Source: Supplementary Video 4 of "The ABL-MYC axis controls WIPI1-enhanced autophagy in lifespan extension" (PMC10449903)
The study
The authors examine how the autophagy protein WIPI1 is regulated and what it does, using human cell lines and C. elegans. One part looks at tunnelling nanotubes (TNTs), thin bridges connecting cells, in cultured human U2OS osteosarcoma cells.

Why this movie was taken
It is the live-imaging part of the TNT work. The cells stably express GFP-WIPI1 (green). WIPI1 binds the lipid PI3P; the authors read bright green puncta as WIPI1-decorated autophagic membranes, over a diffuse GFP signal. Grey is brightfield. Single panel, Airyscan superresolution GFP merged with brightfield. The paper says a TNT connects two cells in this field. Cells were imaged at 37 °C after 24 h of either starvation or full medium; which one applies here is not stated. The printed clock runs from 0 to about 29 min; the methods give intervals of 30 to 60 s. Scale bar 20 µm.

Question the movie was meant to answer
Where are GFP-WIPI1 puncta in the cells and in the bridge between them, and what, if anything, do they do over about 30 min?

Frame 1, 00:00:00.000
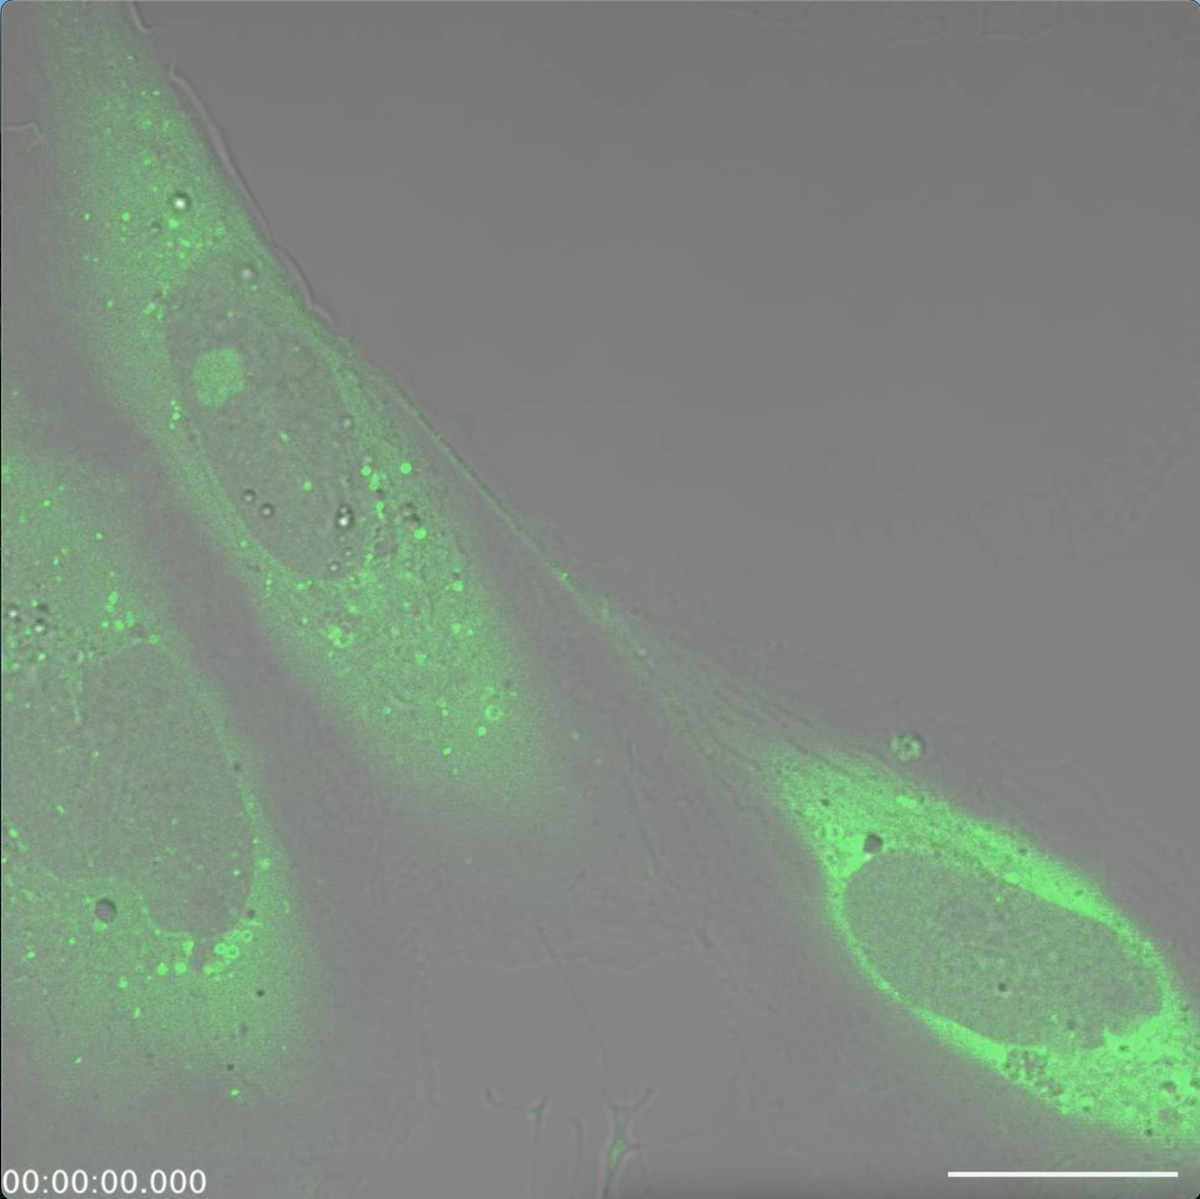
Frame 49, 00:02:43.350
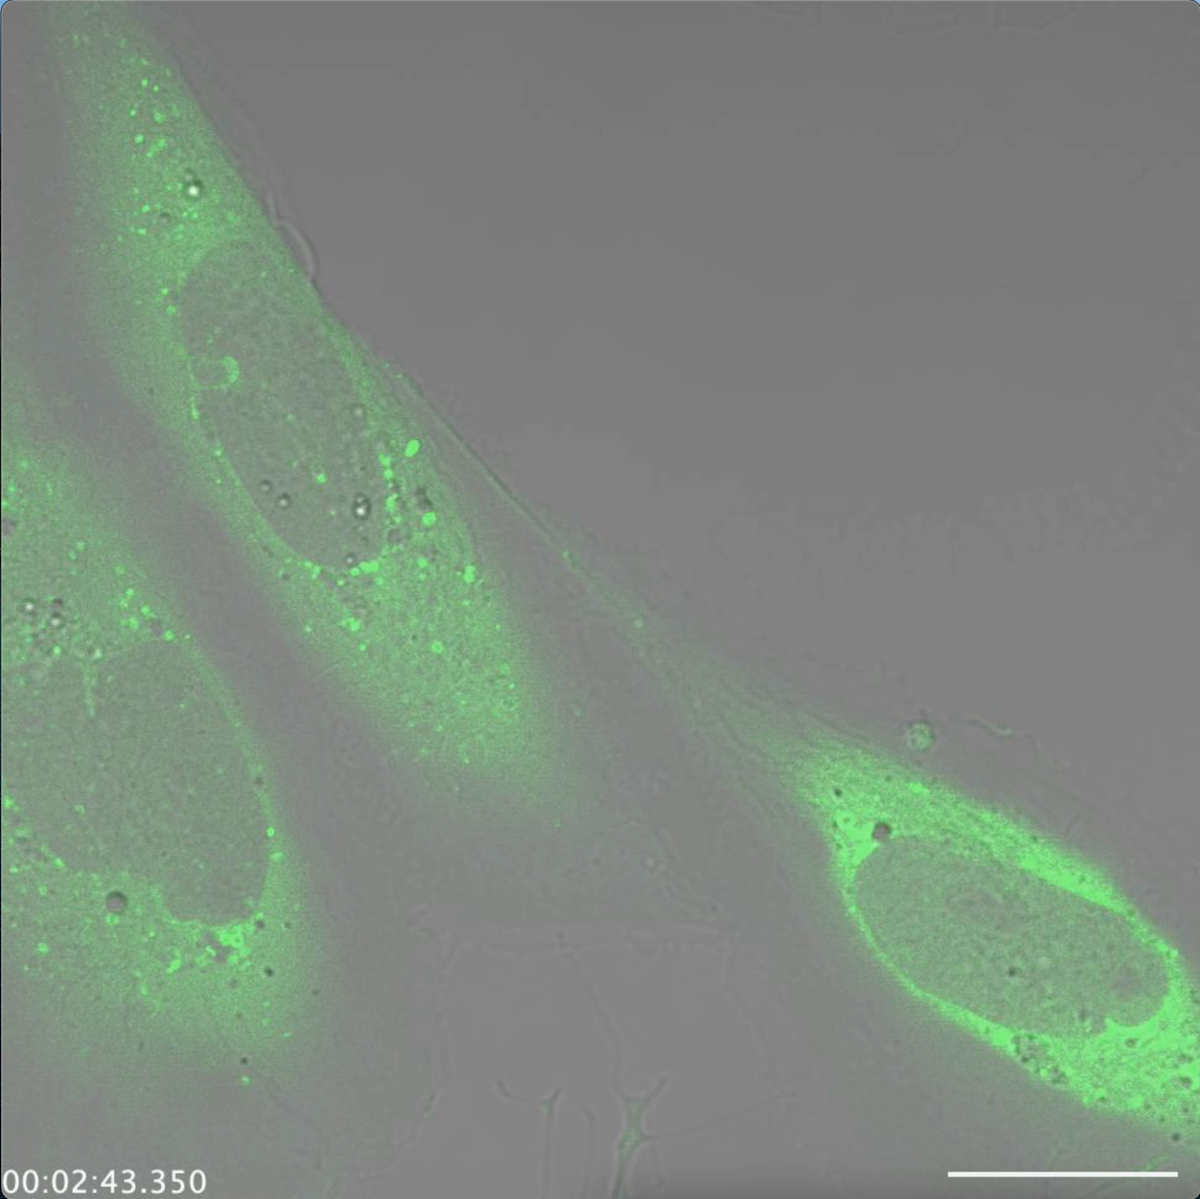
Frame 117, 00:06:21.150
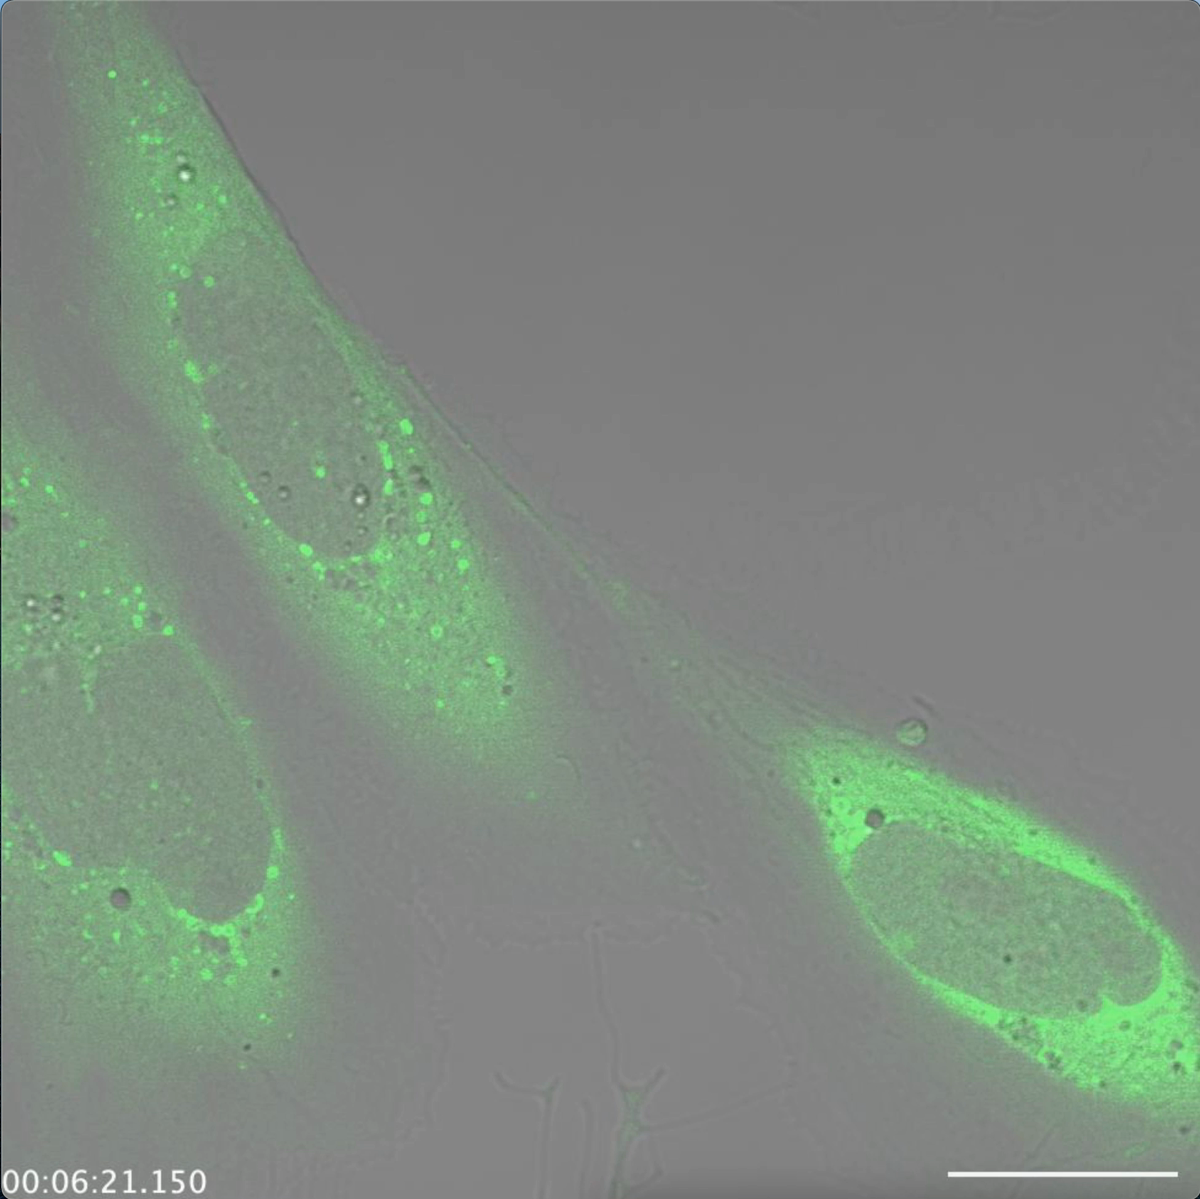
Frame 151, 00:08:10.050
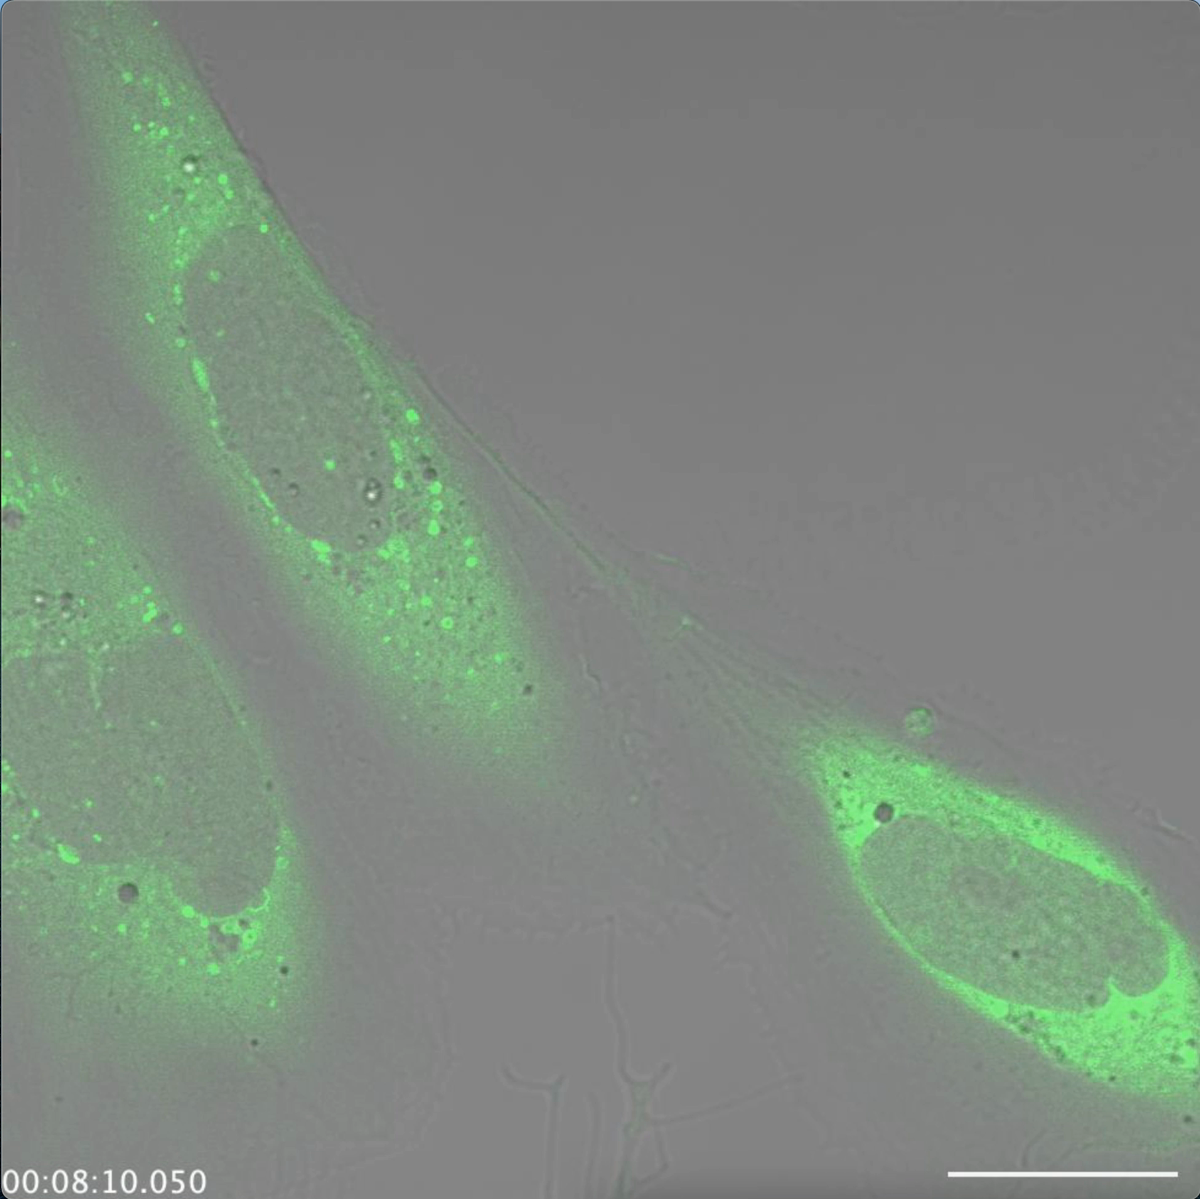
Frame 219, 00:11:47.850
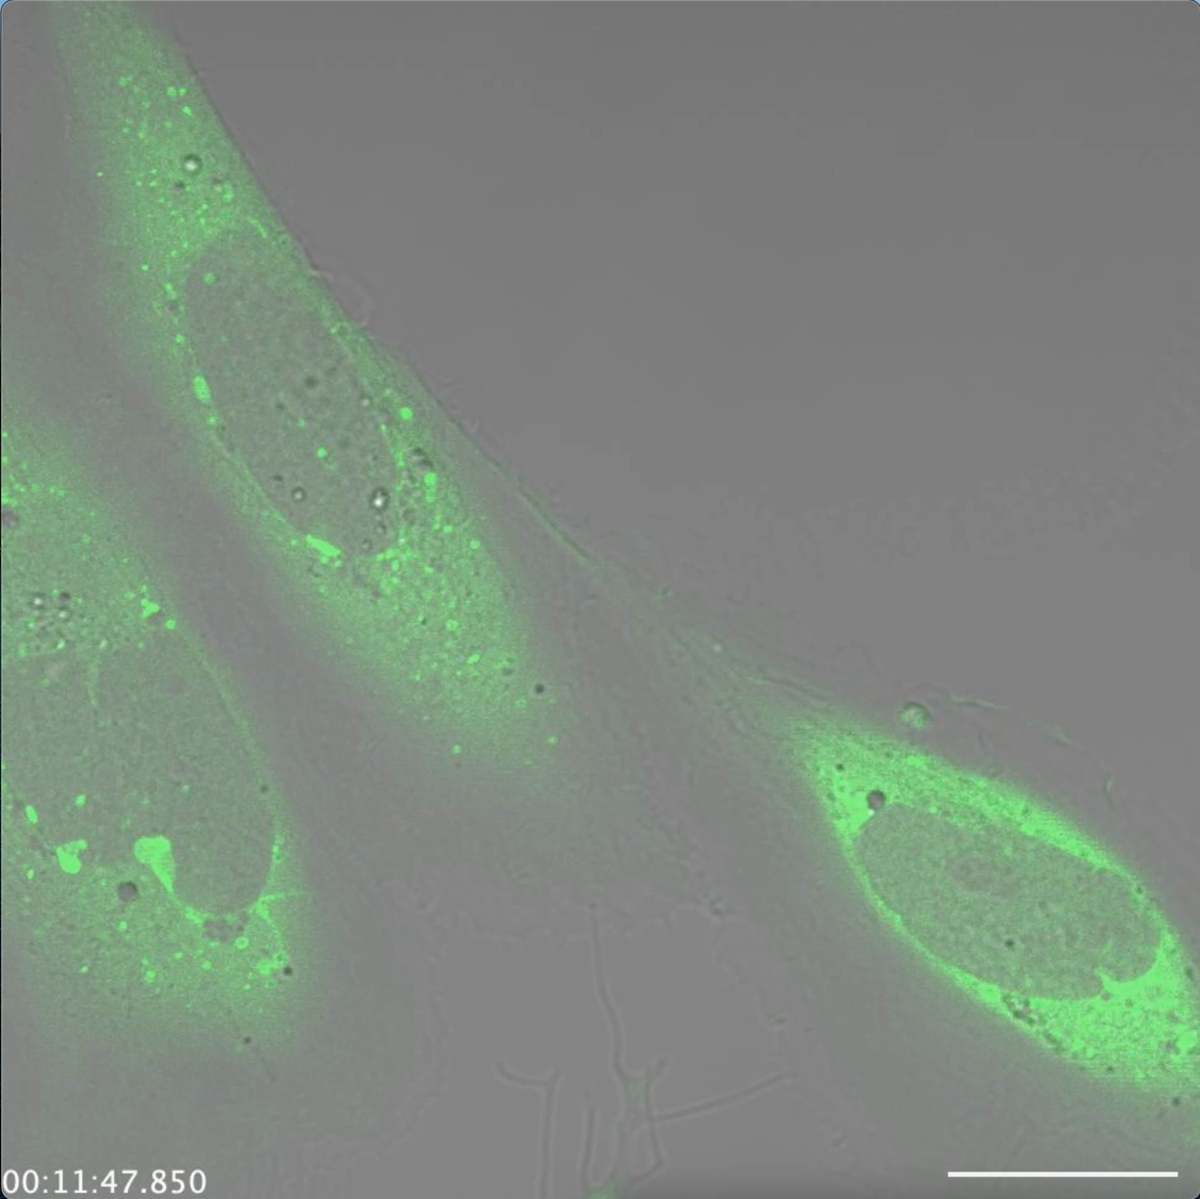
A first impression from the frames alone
A small GFP-bearing vesicle-like body outside the cell meets the cell margin and stays attached. Seen, and not covered by the notes: a round body of roughly 2-3 µm with GFP signal lies clear of the cell at 0:00. It shows a bright internal spot around 3:38-4:32, and has thin fibres near it at several times. The gap to the margin closes by about 12-15 min and the body then remains as a bump on the margin to the end. By eye, the dark droplet at the nuclear tip moves toward the body by a few micrometres before contact, and the two move together afterwards, suggesting that the cell edge came to the body and adhered. Inference: a migrasome-like vesicle on a retraction fibre, a tethered bleb, or a GFP-containing fragment being recaptured. If it truly holds WIPI1 membranes, it is a second, non-bridge route for WIPI1 material outside the cell.

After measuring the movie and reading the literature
A glowing blob, probably over the cell's thin skirt
In one movie, one 3 µm green blob that seems to float free beside a cell probably lies, as seen from above, over that cell's own thin and almost invisible outer skirt, and it stays still on the glass for about 13 minutes while the thicker part of the cell moves up to it.

This rests on one body beside one cell in one movie. The deciding tests (z-stack, membrane marker, bleaching, GFP-free cells) do not exist in the material, and the lamella test I could add came out mixed.

The first reader saw a small green body outside the right-hand cell that met the margin and stayed. The body is real: about 3 µm wide, present in 33 of 33 acquisitions, seen in brightfield and GFP, and in the GFP-only Video 5 of the same recording. Its bright spot lasts 3 acquisitions at roughly twice the usual peak.

'Outside the cell' is doubtful. In GFP the cell seems to end where its thick cytoplasm ends, but high-passed brightfield shows a ruffled edge line further out, 1.6-6.1 µm from the body's centre and beyond 2 µm in 31 of 33 acquisitions. Straight beyond the body, fine texture passes a cell-free control in 13 of 14 acquisitions at 1.9-2.6 µm, though diffraction from the body may help. Faint GFP is present in 15 of 15 on the lower-right flank. Against this, flank texture beats banded cell-free patches in only 1-7 of 14 acquisitions, in a control that also misses 44% of undoubted lamella, and upper-left GFP passes in only 5 of 15. I therefore call a lamella around the body probable, not proved.

The movement claim is mostly right. Against fibre tips on the glass, read by hand, the body stays within about 0.1 µm in 6 of 6 sampled acquisitions to 12.7 min, while the nuclear-tip droplet advances 1.6 µm, mostly after 8 min, and 2.7 µm by the end. The GFP gap closes at about 13.6 min: on-axis signal stays near flank level in 13 of 15 acquisitions before and is well above it in 3 of 3 after. What arrives is the border of the thick cytoplasm. Focus drift may add to the margin shift but not to the droplet's movement relative to the body. Adhesion, fusion and cause are untested.

The best reading is a long-lived knob of the cell's own cytoplasm on its lamella (about 50%), since GFP is at a diluted cytosolic level and shape changes between acquisitions. Its 29 min life is too long for a classic bleb, and no clear bridge is resolved. A shed fragment or migrasome is close behind (about 38%); size and stillness fit, but no retraction fibre reaches it.

The paper does not mention the body. Fig. 6g is cropped around the bridge, and Supplementary Fig. 8 shows fixed cells only. Nearest known is the migrasome (PMC11473597); all that is left as new is one case with GFP-WIPI1 signal. There is no case for a second export route. Scored low.

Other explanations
1. Detached GFP-bearing fragment (migrasome, apoptotic or cytoplast piece) on, under or just at the edge of the lamella, about 38%. For: round, about 3 µm (migrasomes 0.5-3 µm); still on the glass; no clear bridge; the lamella test on the flanks is weak. Against: migrasomes form at ends or branch points of retraction fibres behind a cell; here an active ruffled edge lies beyond, and no fibre reaching the body is resolved.
2. Autofluorescent or GFP-binding debris, about 9%. For: one green channel, no GFP-free cells. Against: a transient internal spot and active shape change.
3. Macropinosome or vacuole, about 3%. For: ring-like at times. Against: interior brighter than its surroundings.
4. Focus drift making the margin appear to advance: focus does change (fibres lose contrast) and may add to the margin shift, but the droplet is a discrete object that moves relative to the body.
Adhesion: after about 14 min both keep about the same distance, but the body was static before too, so the endoplasm stopping there is enough. Adhesion is untested.

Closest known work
Nearest: PMC11473597 (opened by passages), migrasome review: vesicles 0.5-3 µm at retraction-fibre tips or junctions, left in place, adhering to or engulfed by cells. Same: size, stillness, inner texture, later neighbour contact. Differs: here no fibre, no marker, no engulfment, and an outer cell edge is seen beyond the body. Left as new: only the single case with GFP-WIPI1 signal.
PMC9950420 (opened by passages): TSPAN4 swellings on retraction fibres grow to microns, some shrink back. Same: size. Differs: fibre-borne, marker-defined.
PMC11081009 (opened by passages): other protrusions can carry vesicle-like structures easily confused with migrasomes. It supports caution.
PMC4632591 (opened by passages): blebs expand in 10-30 s, retract in 1-2 min. Same: rounded cytoplasmic protrusion. Differs: this lasts 29 min.
PMC12955746 (listing only, not opened): LC3 released by several routes; biochemical, not WIPI1.
No listing in checks or 33-36 named WIPI1 in migrasomes or blebs; a title-and-abstract search cannot exclude it.

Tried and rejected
Phase correlation of the bottom region failed after about 24 acquisitions (127 px jump) and template tracking of a fibre lost score (down to 0.06); substrate drift was read by hand from gridded panels. A first body tracker sat off-centre on early frames and was replaced by a GFP top-hat centroid; after contact that covers only part of the bump, so late positions scatter. My first lamella test compared only with ground 8-11 µm out and a small window, and looked clean; against banded cell-free patches it does not separate on the flanks, so the earlier statement that lamella is shown from the start is narrowed to probable, and the '2-5 µm' edge is corrected to 1.6-6.1 µm. The fixed cytosol box in the upper cell drifts with the field and was not used. Filaments near the body were considered as retraction fibres; they lie at or near the outer edge line and change at each acquisition, so ruffles are likelier.

